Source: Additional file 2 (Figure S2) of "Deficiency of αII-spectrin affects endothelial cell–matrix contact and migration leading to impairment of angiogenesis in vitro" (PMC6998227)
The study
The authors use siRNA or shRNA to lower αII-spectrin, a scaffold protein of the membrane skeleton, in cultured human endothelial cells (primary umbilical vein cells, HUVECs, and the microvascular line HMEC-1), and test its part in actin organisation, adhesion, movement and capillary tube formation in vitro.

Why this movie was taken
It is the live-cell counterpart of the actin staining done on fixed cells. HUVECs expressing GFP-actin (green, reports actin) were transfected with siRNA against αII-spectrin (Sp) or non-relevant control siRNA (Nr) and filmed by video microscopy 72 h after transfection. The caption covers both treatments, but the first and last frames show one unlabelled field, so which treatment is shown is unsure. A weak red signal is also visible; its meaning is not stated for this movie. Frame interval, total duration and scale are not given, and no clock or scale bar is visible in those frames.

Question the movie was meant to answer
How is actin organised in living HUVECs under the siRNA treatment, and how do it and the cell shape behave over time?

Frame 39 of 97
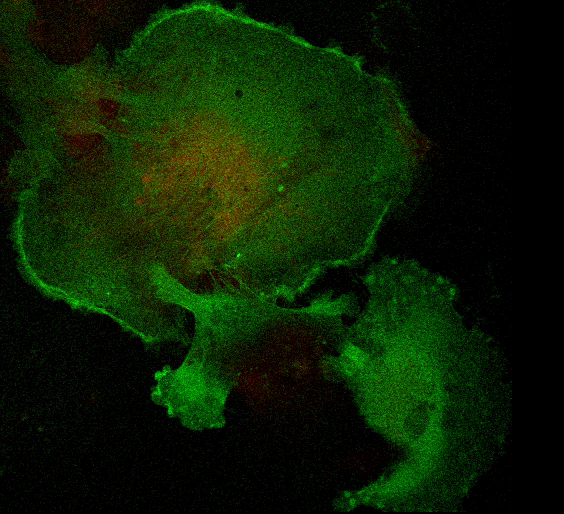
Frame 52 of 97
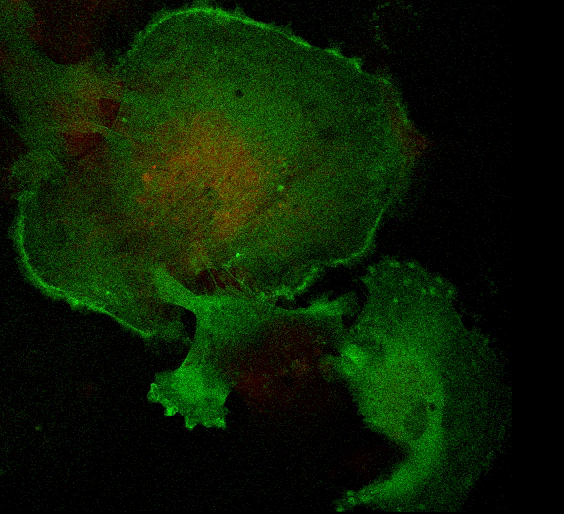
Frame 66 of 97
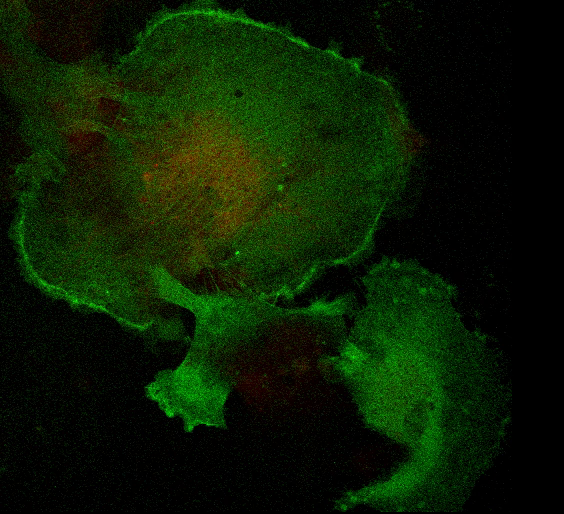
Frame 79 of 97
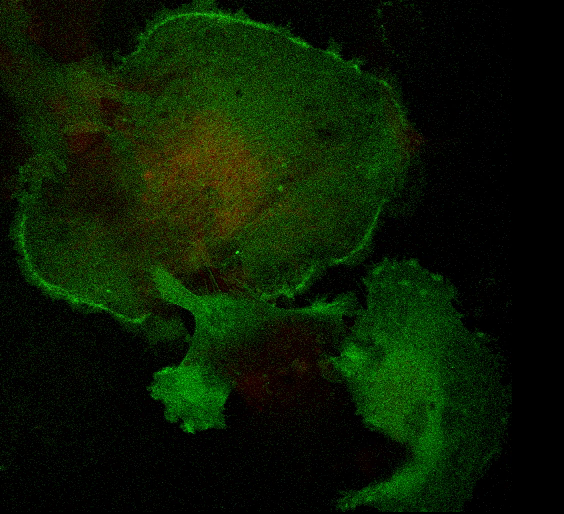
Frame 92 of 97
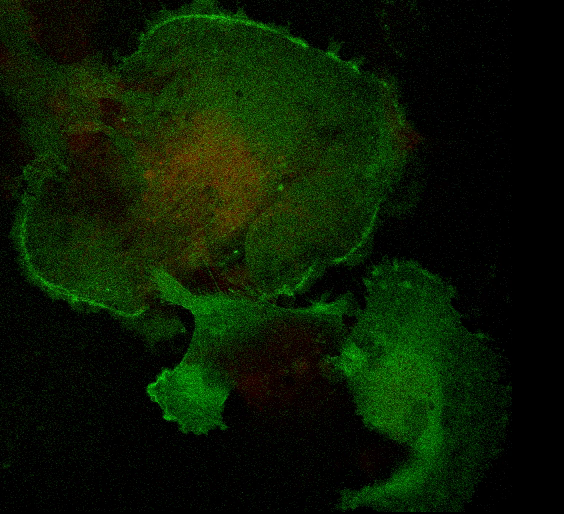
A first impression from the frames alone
A faint actin sheet becomes more even and distinct outside the band while the rest of the large cell dims. Seen: in early frames this gap holds only patchy, faint GFP-actin with dark holes. From about 46 to 84 it holds a more even, rounded sheet with its own outer margin, while the large cell as a whole loses signal. It draws back from the arm only at the end (92-95). Inference: if the sheet were only material left behind by the retreating band, it should thin and fade. Filling in suggests new lamella growing beyond the old band, or cytoplasm flowing through a gap in the band. The notes treat it as residue, so this would be a second, opposite behaviour at the same edge. A dim cell underneath could look the same.

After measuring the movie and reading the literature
Stranded cell flap brightens without growing outward
In one vessel-lining cell, a flap of cell edge left outside a retreating actin rim became about a third brighter and more even while its outer border barely moved, so it was neither fading debris nor clear outward growth; why it brightened is untested.

The tests that would settle the cause cannot be run here: there is no membrane, adhesion, assembly or height signal, the treatment is unlabelled, and this is one sheet in one cell. One test also went against my first account, as told below.

As the large endothelial cell shrinks, the tip of its bright actin band pulls back and hooks inward, leaving a flap of thin lamella outside it, facing a neighbour's arm. The first reader's observation is correct. In the 32 distinct images, a fixed box in the flap rises from 33.6 to 45.2 with no correction, while the cell body falls from 81.6 to 57.1. The gain is 1.34 to 1.74-fold depending on the reference. Only 5 of 1759 equal boxes reach it, one overlapping the flap and four around the neighbour's mobile foot. Texture becomes more even. Drift, bleaching, repeated frames and gross focus do not explain it.

The interpretation is only partly right. The flap is not residue that simply fades. But outward growth is not seen: at six thresholds its outer edge shows no sustained advance, though it creeps about 2 px outward at times. At one low threshold it even moves inward early. Area cannot decide, because it rises or falls with the threshold.

I first favoured gathering of actin from the emptying cleft. The budget fits: the cleft loses more than the core gains. Yet the pattern in the core shifts cellward in 8 of 9 comparisons, which is not the direction expected from the cleft. That suits local assembly with inward flow, although the moving inner border could produce the same shift and total signal falls. Both remain open.

At the end the right edge jumps back about 8 px in one image. A bright spot bridging to the arm had already shifted inward; that its release caused the recoil is inference.

Neither other movie repeats the event, and neither has the same geometry. One lobe in the spectrin-depleted movie truly advances; one in the control movie withdraws. A second sheet in this movie keeps its border but does not brighten steadily.

The paper's text, Figs 1, 2, 4 and S1 and the blot supplement do not report this. Endothelial gaps refilled by advancing lamellipodia after fibre recoil are known; a flap that brightens in place is a modest variation. No link to spectrin can be claimed. Photobleaching recovery of GFP-actin in the flap, with a membrane dye, would separate assembly from gathering.

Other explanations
Outward growth beyond the band: about 8%. For: core gain and 2 px outward creep. Against: no sustained advance at six thresholds.
Second cell creeping in beneath: about 12%. For: dim red-positive neighbours; normalised sheet area rises 791 to 1085 px in frames 60-90. Against: continuity with the lamella; with fixed raw thresholds area is flat or falls. Uncovering a constant layer alone cannot brighten a fixed box.
Inflow of cytoplasm through the band gap: about 5%. For: the core brightens. Against: core pattern moves cellward, not outward.
Fading residue: about 2%, against the raw rise.
Local height change or other imaging cause: about 3%; drift, bleaching, duplicates and gross focus tested, local height not testable.

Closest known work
Nearest: PMC4320108 (opened in passages). Same: GFP-actin in live endothelial cells, cortical fibres recoil or move inward, and thin lamellipodia act at the gap. Differs: there they advance and close the gap; here the border is nearly fixed and the gap to the arm widens. Left as new: one retained lobe that brightens in place outside the band.
PMC7815704 (opened in passages): junction-associated lamellipodia at endothelial contacts; same setting, but defined by protrusion and VE-cadherin, unseen here.
PMC3914813 (opened in passages): lamellipodium collapse into arcs and lamella; no lobe outside an arc in the passages read.
PMC7547731 (opened in passages): spectrin in retracting, low-actin zones; context only.

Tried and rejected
Outward growth: six-threshold margin test found no sustained advance; an area count did find growth in the Sp lobe. Bleach correction as the cause: rejected, the rise is in uncorrected values. Area as evidence: rejected, its sign depends on threshold. Simple gathering from the cleft as a proven cause: withdrawn after the pattern-shift test (band control moved 1-3 px cellward, empty background gave correlations of 0.4 or less). Right-edge sheet as a repeat of brightening: rejected. Spot tracking: unreliable.

